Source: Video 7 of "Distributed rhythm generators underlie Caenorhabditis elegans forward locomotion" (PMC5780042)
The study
The authors use targeted light, cell ablation and nerve cord lesions in C. elegans to ask where the rhythm for forward undulation is generated and how body regions are coupled.

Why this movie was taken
It tests coupling between body regions. A freely swimming worm, in 17% dextran in a chamber 80 µm thick, is filmed in dark field (worm bright, background black; no fluorescent reporter). Green 532 nm light is pulsed onto the mid-body (body coordinates 33-66; 0 = head tip, 100 = tail end), activating the inhibitory opsin NpHR. The movie has two parts, one worm each: NpHR in body wall muscles (Pmyo-3, L4 larvae) and in cholinergic neurons (Punc-17, day 1 adults), probably in that order. The text gives 2 Hz for the example trials; the rate here is not stated. The printed 'DLP' label presumably gives the projector state. About 40 frames per s, about 18 s per part; the clock probably restarts in part 2. No scale bar; head and tail are not labelled.

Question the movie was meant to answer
Does pulsed inhibition of the mid-body affect bending elsewhere in the body, including the head, and if so how?

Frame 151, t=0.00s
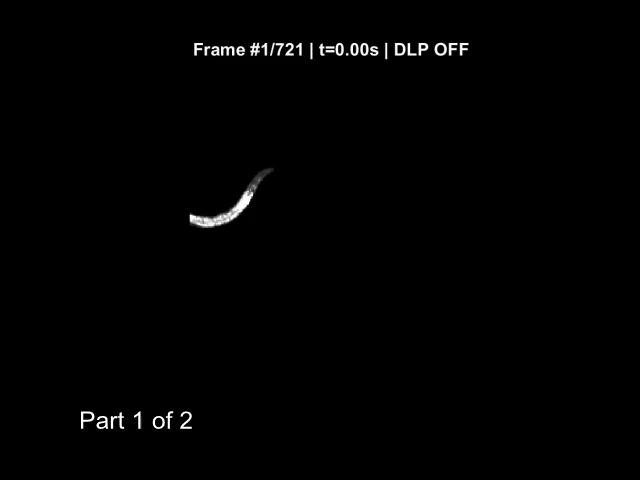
The system is the motor circuit of *C. elegans*, which turns rhythmic neural activity into bends travelling from head to tail. Cholinergic motor neurons excite body wall muscle on one side while, through GABAergic neurons, the opposite side is relaxed; the sides then alternate. Each region must also be timed to its neighbours, by neural signals, by proprioceptive sensing of neighbouring bends, or both. Light-driven NpHR pumps chloride inward and hyperpolarizes the cells carrying it, here the body wall muscles (Pmyo-3::NpHR, as the title card states). Pulsing it in the mid-body will relax that region rhythmically, testing whether the rest of the body, including the head upstream, follows.

For now the projector is off, so the worm is unperturbed and its posture should reflect its own motor pattern. The body holds a smooth, deep bend that reverses near the visible tip, so muscle on opposite sides is probably shortened in neighbouring regions, as expected for an undulation, although one frame cannot show movement. The tip is dim and gives way abruptly to a strongly scattering trunk. This probably marks the pharynx meeting the granule-rich intestine, making this the head, but swimming direction must confirm it. The other end is cut off at the edge of the recorded field, so whole-body posture cannot yet be judged.

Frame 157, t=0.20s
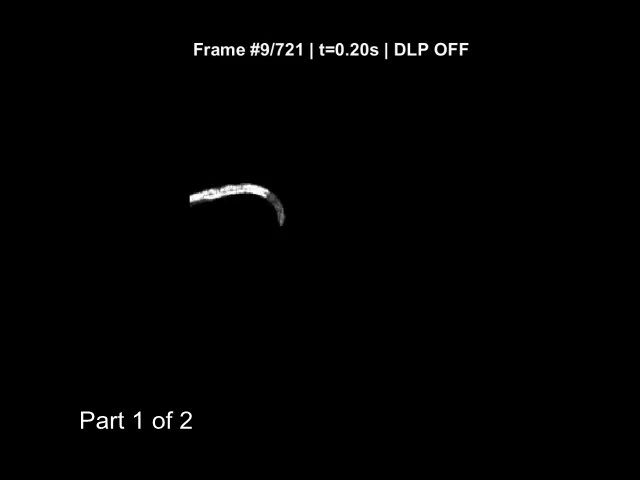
The undisturbed motor circuit is sending a bend backward along the body. The small counter-bend at the dim tip deepens within 0.2 s into a tight hook and spreads into the front of the trunk, while the older, opposite bend shifts away from the tip until the visible trunk is almost straight. Motor neurons are therefore probably switching excitation from one side's muscles to the other, first at the tip and slightly later behind it. In other work, B-type motor neurons sense the bend in front and help pass it back, but these frames cannot separate that from neural timing signals.

A little more trunk has entered the field, so the worm is travelling dim end first, as the wave direction predicts. This strengthens the case that this end is the head and the worm is swimming forward, although a tail-first reversal would produce the same mechanics. The projector is still off, so this is the intrinsic baseline; no full cycle has yet been seen to give its frequency.

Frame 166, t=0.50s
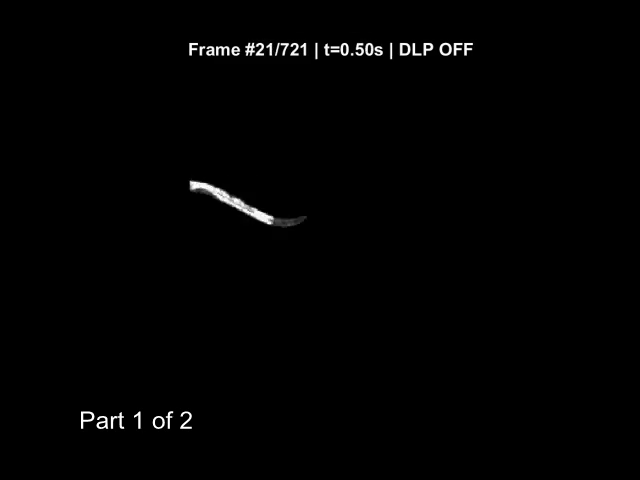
The motor circuit completes roughly half a bending cycle in the head and passes the bend back. The hooked bend leaves the tip within about 0.1 s, sits at the head-trunk junction, then rounds through the anterior trunk, and by 0.50 s has reached the cut-off edge with nearly straight trunk behind the head. Meanwhile the tip straightens, begins to curve the other way by 0.40 s, and is clearly bent to the opposite side at 0.50 s. The head therefore reverses while the trunk still holds the earlier bend, so excitation has probably already switched sides in head muscle while anterior trunk muscle is still contracting on the old side.

Counter-bends that were just starting at 0.00 and 0.40 s, on opposite sides, suggest a period near 0.8 s, a rough unperturbed baseline. Slightly more trunk has entered as the bend ran backward, again supporting forward swimming. The projector remains off, so NpHR has not yet tested what couples these regions.

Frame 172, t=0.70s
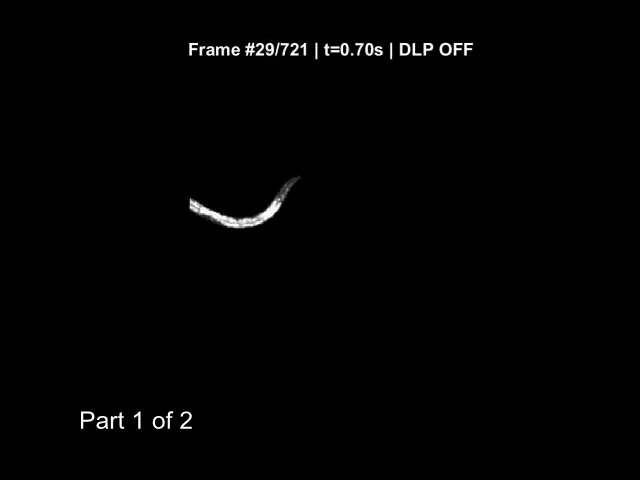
The motor circuit carries the new bend from the head into the trunk and starts the next one behind it, so one full head cycle has now been seen. At 0.50 s the bend is confined mainly to the head. By 0.58 s it spans the head-trunk junction, and by 0.70 s it is a deep arc in the anterior trunk, while the older, opposite bend fades at the cut-off edge. Anterior trunk muscle has therefore probably followed head muscle to the new side with a lag of roughly 0.1-0.2 s.

At 0.70 s the tip is already curling back the other way, on the same side as the counter-bend at 0.00 s. This refines the earlier 0.8 s estimate to about 0.7 s, or 1.4 Hz. If the pulses come at 2 Hz, as in the paper's example trials, a head completing one cycle per pulse would have to speed up noticeably, whereas a head reversing once per pulse would have to slow to about 1 Hz. The projector is still off, so this remains intrinsic rhythm.

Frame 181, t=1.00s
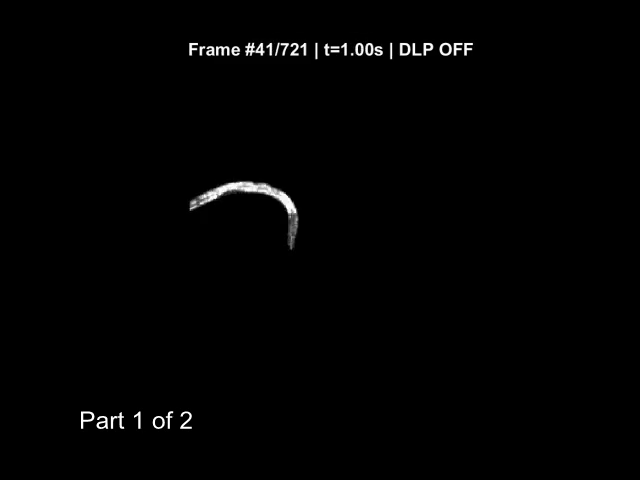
The motor circuit now passes the bend begun at the tip at 0.70 s into the trunk, repeating the unperturbed cycle. This bend curves through the head by 0.78 s and across the head-trunk junction by 0.90 s, while the older, opposite bend flattens to leave the trunk almost straight. By 1.00 s the new bend forms a deep arc in the anterior trunk and the head itself has nearly straightened. The head's large swing therefore comes increasingly from contraction behind it, and head muscle is probably near its next switch between sides.

The posture at 1.00 s resembles that expected about 0.3 s into the previous cycle, which fits the 0.7 s period, though two cycles are too few to show how steady it is. More trunk enters the field, mainly after 0.90 s as the trunk arc deepens, consistent with backward-running bends pushing the worm headfirst. The projector is still off, so coupling remains untested.

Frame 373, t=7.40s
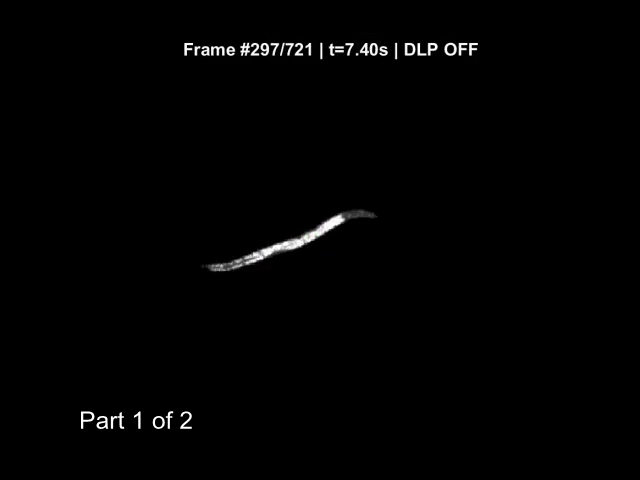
The motor circuit slows its head rhythm almost as soon as mid-body muscle is rhythmically inhibited. Through the unlit swimming up to about 6.0 s, the head cycles every 0.77 s on average and each bend runs to the tail. Light then begins to arrive about every 0.52 s, for roughly 0.2 s at a time, and the head's reversals spread from about 0.38 s apart to 0.5-0.6 s apart. The head shows a similar early bend at 6.40 and 7.40 s, a period near 1.0 s, so it reverses about once per pulse, and successive pulses meet opposite bends (6.70 and 7.08-7.28 s).

After the 6.70 s pulse, the trunk flattens while the tip reverses, and the hook stays mainly in the head until 7.00 s. NpHR has probably relaxed mid-body muscle, weakening the bend there and behind it. If only muscle is inhibited, the head may learn of this through stretch-sensitive neurons. In other work, B motor neurons respond to stretch and pass current mainly toward the interneuron AVB through their gap junctions (PMC10374624), a possible route forward. Passive mechanics could also contribute. The abrupt slowing at light onset suggests entrainment; repeated locking to the pulses would strengthen it.

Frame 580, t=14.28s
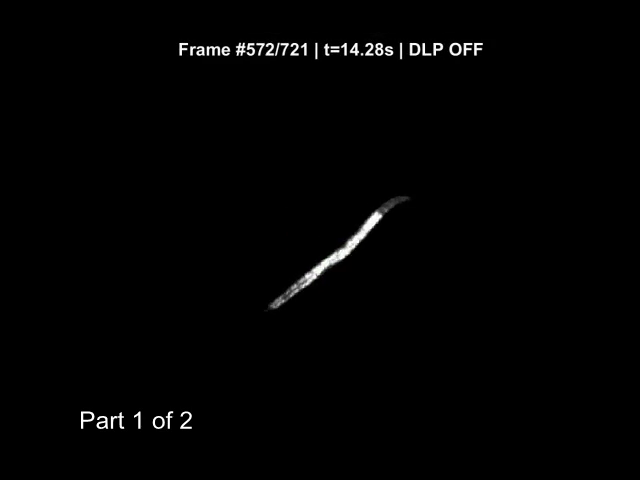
The head of the muscle worm keeps reversing about once per mid-body pulse, which is strong evidence of entrainment. Between 7.4 and 14.28 s, 12 of 13 pulses are followed by a single head reversal, each within about 0.1-0.3 s of light onset, so the head period stays just over 1.0 s where it was 0.77 s before light. The exception is the pulse near 11.8 s: the head stays bent to the same side, deepens that bend again, and reverses only after the next pulse. The similar early head bends at 13.28 and 14.28 s fit this locking, with pulses meeting opposite bends in alternate half cycles.

Mid-body muscle probably relaxes with a delay: the lit region bends more between 13.91 and 14.08 s under light, then flattens by 14.21 s as the tip reverses. In other work, muscle inhibited on both sides straightens through the body's elasticity (PMC8560089). The posterior stays nearly straight, its bending under light falling to about 40% of the unlit amplitude, so the wave propagates poorly past the inhibited region. Mid-body straightening may prompt the head's switch through proprioception, but passive mechanical coupling remains possible.

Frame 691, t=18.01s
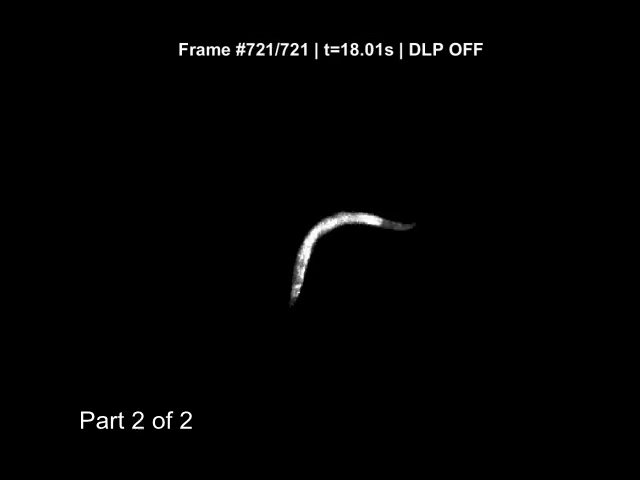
The head of the muscle worm first loses its alternation, then the motor circuit is released from inhibition. After reversing at about 14.7 s, the head stays bent to one side for 1.5 s, through pulses near 15.0 and 15.5 s. Each time it partly unbends as light ends and then deepens the same bend again, so pulses still time its movement but no longer switch its side. It reverses only with the last pulse, which ends about 16.2 s. The unbending may have come too early or too weakly to trigger a switch.

With the light gone, the circuit again carries strong bends through the mid-body to the tail. The head bend formed by 17.28 s enters the anterior trunk by 17.41 s, the mid-body by 17.58 s and the posterior by 17.71 s, while the head reverses behind it. Mid-body muscle has therefore probably recovered enough to pass the wave on.

The rhythm stays slow: the posture at 18.01 s is slightly earlier in the cycle than at 17.01 s, so the period is a little over 1.0 s. Slowness alone therefore does not prove entrainment, since drift or an aftereffect can produce it; timing relative to each pulse is better evidence. The posture follows smoothly from 17.91 s and the clock has not restarted, so this is still the part 1 worm despite the new label.

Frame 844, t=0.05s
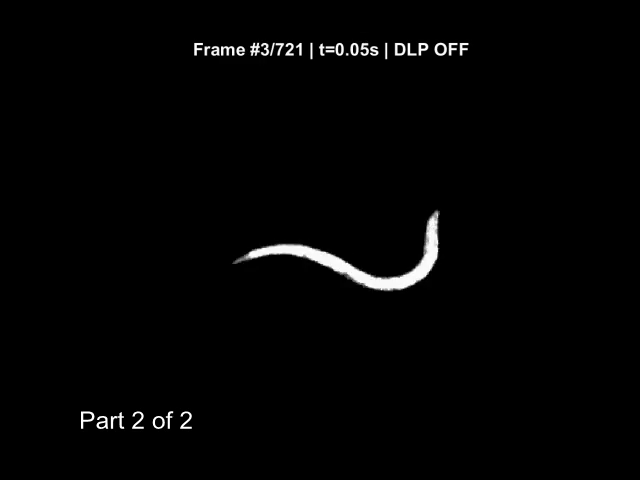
The recording now switches to a second worm. Its genotype confirms that NpHR is in cholinergic neurons (Punc-17) with the A motor neurons intact, whereas part 1 was the muscle worm. Mid-body light should now hyperpolarize the cholinergic motor neurons, A, B and AS types alike, cutting excitation of muscle and of the GABAergic neurons that relax the opposite side. It may also act on passing axons of interneurons such as AVB, because the command interneurons also express unc-17 (PMC4769160). The head could sense the inhibition mechanically, as before, but also through neural connections, including the gap junctions between B neurons and AVB (PMC2694797).

With the projector off, the motor circuit holds a deep bend near the blunter end and a shallower, opposite one further back, consistent with a wave that weakens toward the tail. The finely tapered, dim end is probably the tail here, because its dim part is too short for a pharynx. A single posture gives neither direction nor period, so this worm's own baseline is still needed before any pulse effect can be judged.

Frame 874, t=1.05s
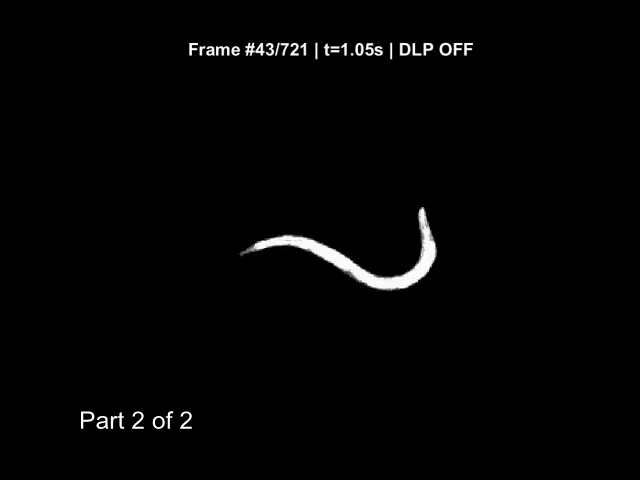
The motor circuit of this second worm completes one unperturbed cycle, sending alternating bends from the blunt end to the tapered end. The deep anterior bend at 0.05 s lies across the mid-body by 0.25 s and in the posterior by 0.38 s, while the head reverses. By 0.55 s the posture is nearly a mirror image, and that opposite bend then follows the same route. The blunt end now shows a longer dim stretch, probably the pharynx, so with the wave direction this supports it being the head and the worm swimming forward.

At 1.05 s the posture is almost that of 0.05 s, but the tip has not begun to turn outward, so the period is slightly over 1.0 s. Pulses 0.5 s apart would therefore already come about twice per natural cycle. Locking would have to show in the head's timing relative to each pulse, not in period alone. The deep mid-body bends at 0.25 and 0.75 s, probably reflecting intact cholinergic drive, give a reference for judging inhibition.

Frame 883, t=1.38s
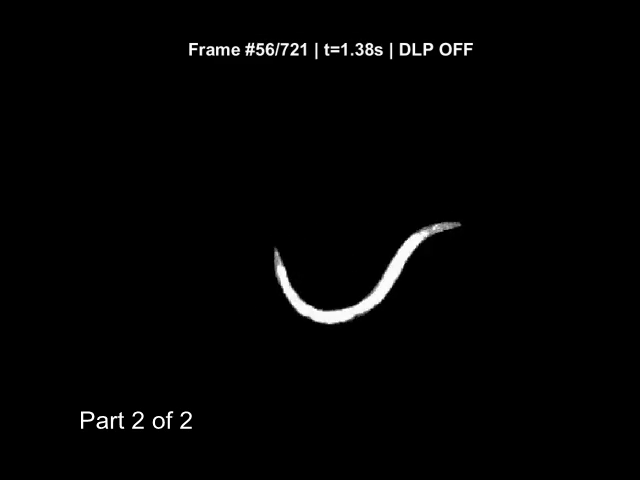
The motor circuit of the second worm begins another unperturbed cycle, carrying the deep anterior bend through the body region that the light will target. The bend's centre lies about a third of the way along the body at 1.05 s and about two thirds at 1.38 s. It therefore crosses roughly coordinates 33-66 in 0.3 s, staying deep, while the tail's older bend disappears. B motor neurons and the muscles they excite are probably recruited in sequence through this stretch, which is the relay that NpHR should interrupt.

The head starts the opposite bend meanwhile: the tip turns outward by 1.18 s, and by 1.38 s the curve spans the head-trunk junction. The head thus switches sides while the mid-body is still bending the old way. This sequence comes about 1.0 s after its counterpart in the first cycle, though so little swimming cannot show how steady the period is. The worm also advances blunt end first, supporting forward swimming. The projector remains off, so coupling is still untested here.

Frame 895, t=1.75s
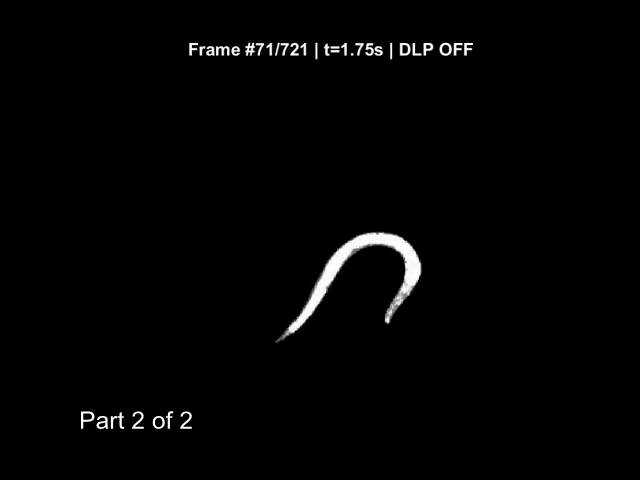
The undisturbed motor circuit moves the new bend from the head into the anterior trunk while the older, opposite bend runs out through the tail. By 1.48 s the new bend curves the head and its junction with the trunk. It then deepens behind them, and by 1.75 s it forms a deep arc from behind the head to about mid-body. The older bend becomes shallower as it moves back, is confined to the tail by 1.68 s and is gone by 1.75 s. Anterior trunk muscle is therefore probably being recruited on the new side as drive to the posterior muscle of the old side fades.

The head has nearly straightened by 1.75 s, so its muscle is probably close to switching sides again. The arc reaches the position its opposite held at 1.05 s only at about 1.7 s, making this half cycle about 0.65 s, against 0.5-0.55 s for the two before it. This natural variation means that locking must be shown over many pulses. The projector remains off.

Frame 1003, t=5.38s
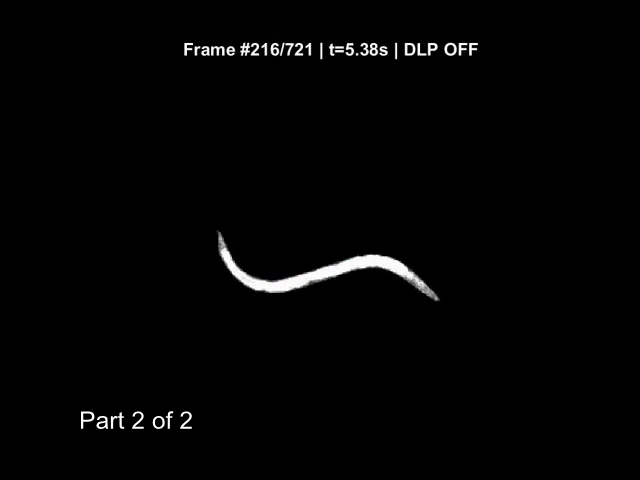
The motor circuit of the second worm nearly stalls when its mid-body cholinergic neurons are first inhibited. Until then the head reverses about every 0.5 s, and deep bends run to the tail. The first pulse, at about 4.05-4.15 s, arrives soon after a head reversal. The whole body then almost freezes in one posture for about 0.3 s after the light ends, while the head bend grows shallower instead of reversing. The head deepens the same bend under the second pulse (about 4.55-4.75 s) and reverses only near 4.9 s. This half cycle lasts about 1.0 s, twice the normal time, so the first pulse fails to trigger a reversal but the second is followed by one.

Inhibition does not block the wave for good: the bend lit at 4.68-4.75 s reaches the posterior by 5.25 s. The mid-body stays nearly straight between 5.25 and 5.38 s as the head bend becomes shallower again after the third pulse, heading for its next reversal. NpHR has probably withdrawn mid-body drive and delayed the anterior rhythm, through B neuron-AVB coupling, direct inhibition of AVB axons, or altered proprioception. A spontaneous pause is unlikely to coincide so closely with light onset but cannot be excluded from one event.

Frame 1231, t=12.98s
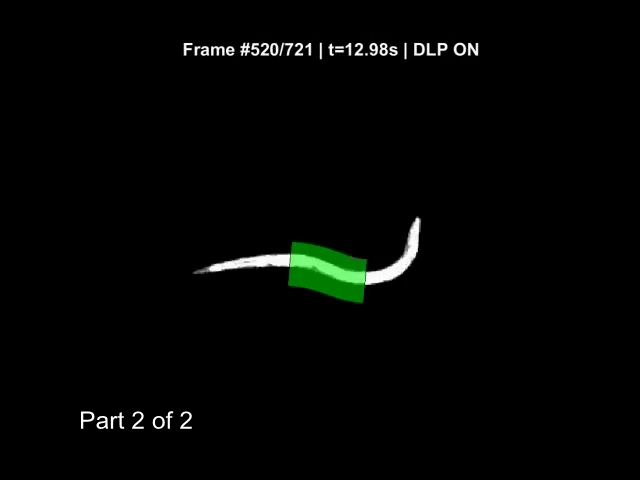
The second worm's head now reverses once per mid-body pulse, and has done so throughout the stretch since about 5.4 s, some 15 pulses in a row without a miss. Each pulse finds the head bent to the side opposite the one before, as at 11.98, 12.48 and 12.98 s, and the tip then swings the other way in the dark gaps (12.25-12.38 and 12.68-12.88 s). Reversals first come about 0.35 s after each pulse begins and settle nearer 0.2 s from about 9 s on, as expected if the head drifts into a preferred timing. The period, about 1.03 s, is still close to the natural one, so an unentrained rhythm would also alternate with pulses for a while. The long run and the settling lag are better evidence than the period.

The wave still crosses the inhibited region, but weakly and unevenly: one bend reaches the posterior strongly by 12.48 s, whereas the opposite one flattens between 12.88 and 12.98 s. Reduced B motor neuron drive probably weakens this relay. Its effect on the head could run through AVB, since B-AVB gap junctions favour current from motor neuron to interneuron in other work (PMC10374624), or through altered proprioception. The muscle worm showed similar timing, so a mechanical route remains plausible.

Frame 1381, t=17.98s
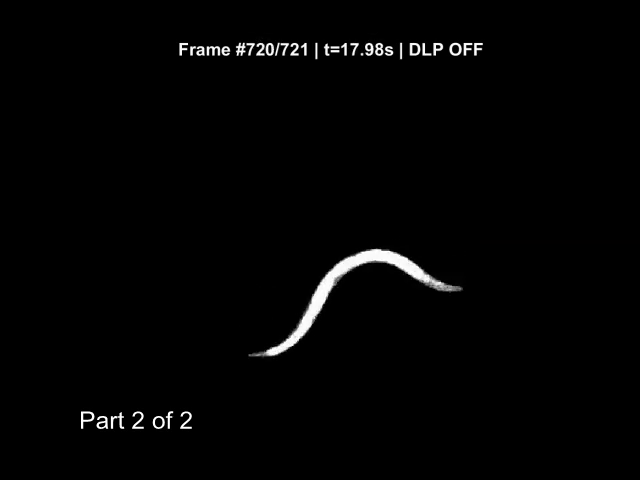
The second worm's motor circuit speeds up as soon as pulsed inhibition ends, and again sends strong bends along the whole body. The last pulse falls at about 14.05-14.15 s and is followed, like those before it, by one head reversal. From the next reversal but one, the head switches sides every 0.40 s instead of every 0.52 s and holds that pace to the end. The anterior bend at 17.05 s lies just behind mid-body by 17.25 s, as the head turns the other way; that opposite bend is deep in the mid-body by 17.68 s and in the tail by 17.88 s. The deep mid-body curve contrasts with the nearly straight posterior at 12.98 s, so cholinergic drive has probably recovered.

The period is now about 0.8 s, against just over 1.0 s under light. Because the change comes within about one half cycle of the last pulse, slow drift is a poor explanation. The pulses had probably been holding the head to a slower pace, though a rebound after release from hyperpolarization could also speed it, since even before light the period was 1.0-1.2 s. Together with the unbroken run of reversals, this supports backward-to-head coupling; its route is unresolved.

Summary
Cholinergic motor neurons excite muscle on alternating sides, and forward swimming arises as each bend passes from head to tail. Before light, the muscle-NpHR worm cycled in about 0.77 s on average (0-6 s), and the neuron-NpHR worm in about 1.0-1.2 s (0-4 s). In both, the head reversed while the trunk still held the earlier bend.

Each worm then received 20 mid-body pulses, about 0.52 s apart and 0.2 s long (6.1-16.2 s and 4.05-14.15 s). They weakened bending in and behind the mid-body without fully blocking the wave; the muscle worm's posterior bending fell to about 40%. The muscle worm's head slowed at once to a period just over 1.0 s, with one reversal per pulse for 17 of 20 pulses. The neuronal worm stalled at the first pulse, then reversed once after each of the other 19.

Without light, strong whole-body waves returned in both worms. The muscle worm stayed slow for the cycle or so that was filmed, whereas the neuronal worm stepped within about half a cycle to 0.8 s.

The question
Yes, in these two worms. Mid-body inhibition changed bending elsewhere: the posterior flattened, and the head fell into step with the pulses, two pulses per full cycle, usually reversing 0.1-0.4 s after each began. The strongest signs are the muscle worm's immediate slowing at light onset, the neuronal worm's reset at the first pulse, and its abrupt change of pace after the last. This supports an influence travelling forward to the head.

There is one worm per genotype, and the neuronal worm's natural half cycle was already close to the pulse interval, so its unbroken run alone is weaker evidence than it looks. Muscle inhibition makes proprioceptive feedback plausible: in other work B motor neurons are stretch-sensitive and signal to AVB through gap junctions (PMC10374624). Passive mechanics, B neuron-AVB coupling and, in the neuronal worm, direct inhibition of AVB axons remain unseparated.

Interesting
1. The neuronal worm almost freezes after its first pulse (about 4.1-4.5 s), the head bend relaxing and re-forming before it reverses near 4.9 s. The reversal lag then shortens from about 0.35 to 0.2 s over the first 5 s. The head oscillator may be reset, then drift into a stable phase. Confident of the stall, less of the cause. Test: single pulses at varied phases, measuring the head's phase shift.

2. The muscle worm's head misses three reversals (pulses near 11.8, 15.0 and 15.5 s) yet deepens the same bend again with the pulses. In other work, head-muscle inhibition early in a bend lets that bend resume while later inhibition ends it (PMC8560089); mid-body pulses may act similarly. Moderate confidence. Test: relate misses to head phase at each pulse over many worms.

3. Opposite bends cross the neuronal worm's inhibited region unequally: posterior bending to one side falls by about half under light, while the other is nearly unchanged. This could reflect pulse phase or unequal dorsal and ventral drive. Confident of the asymmetry in this worm, low confidence in the cause. Test: mark the ventral side and vary pulse timing.

4. After light, the muscle worm remains slower than its baseline, while the neuronal worm becomes faster than its own. Muscle may recover slowly, while neurons may rebound after hyperpolarization; arousal, drift, or stage could also explain it. Low confidence. Test: longer recordings, stage-matched worms, no-retinal controls, and calcium imaging of muscle and B neurons after the last pulse.

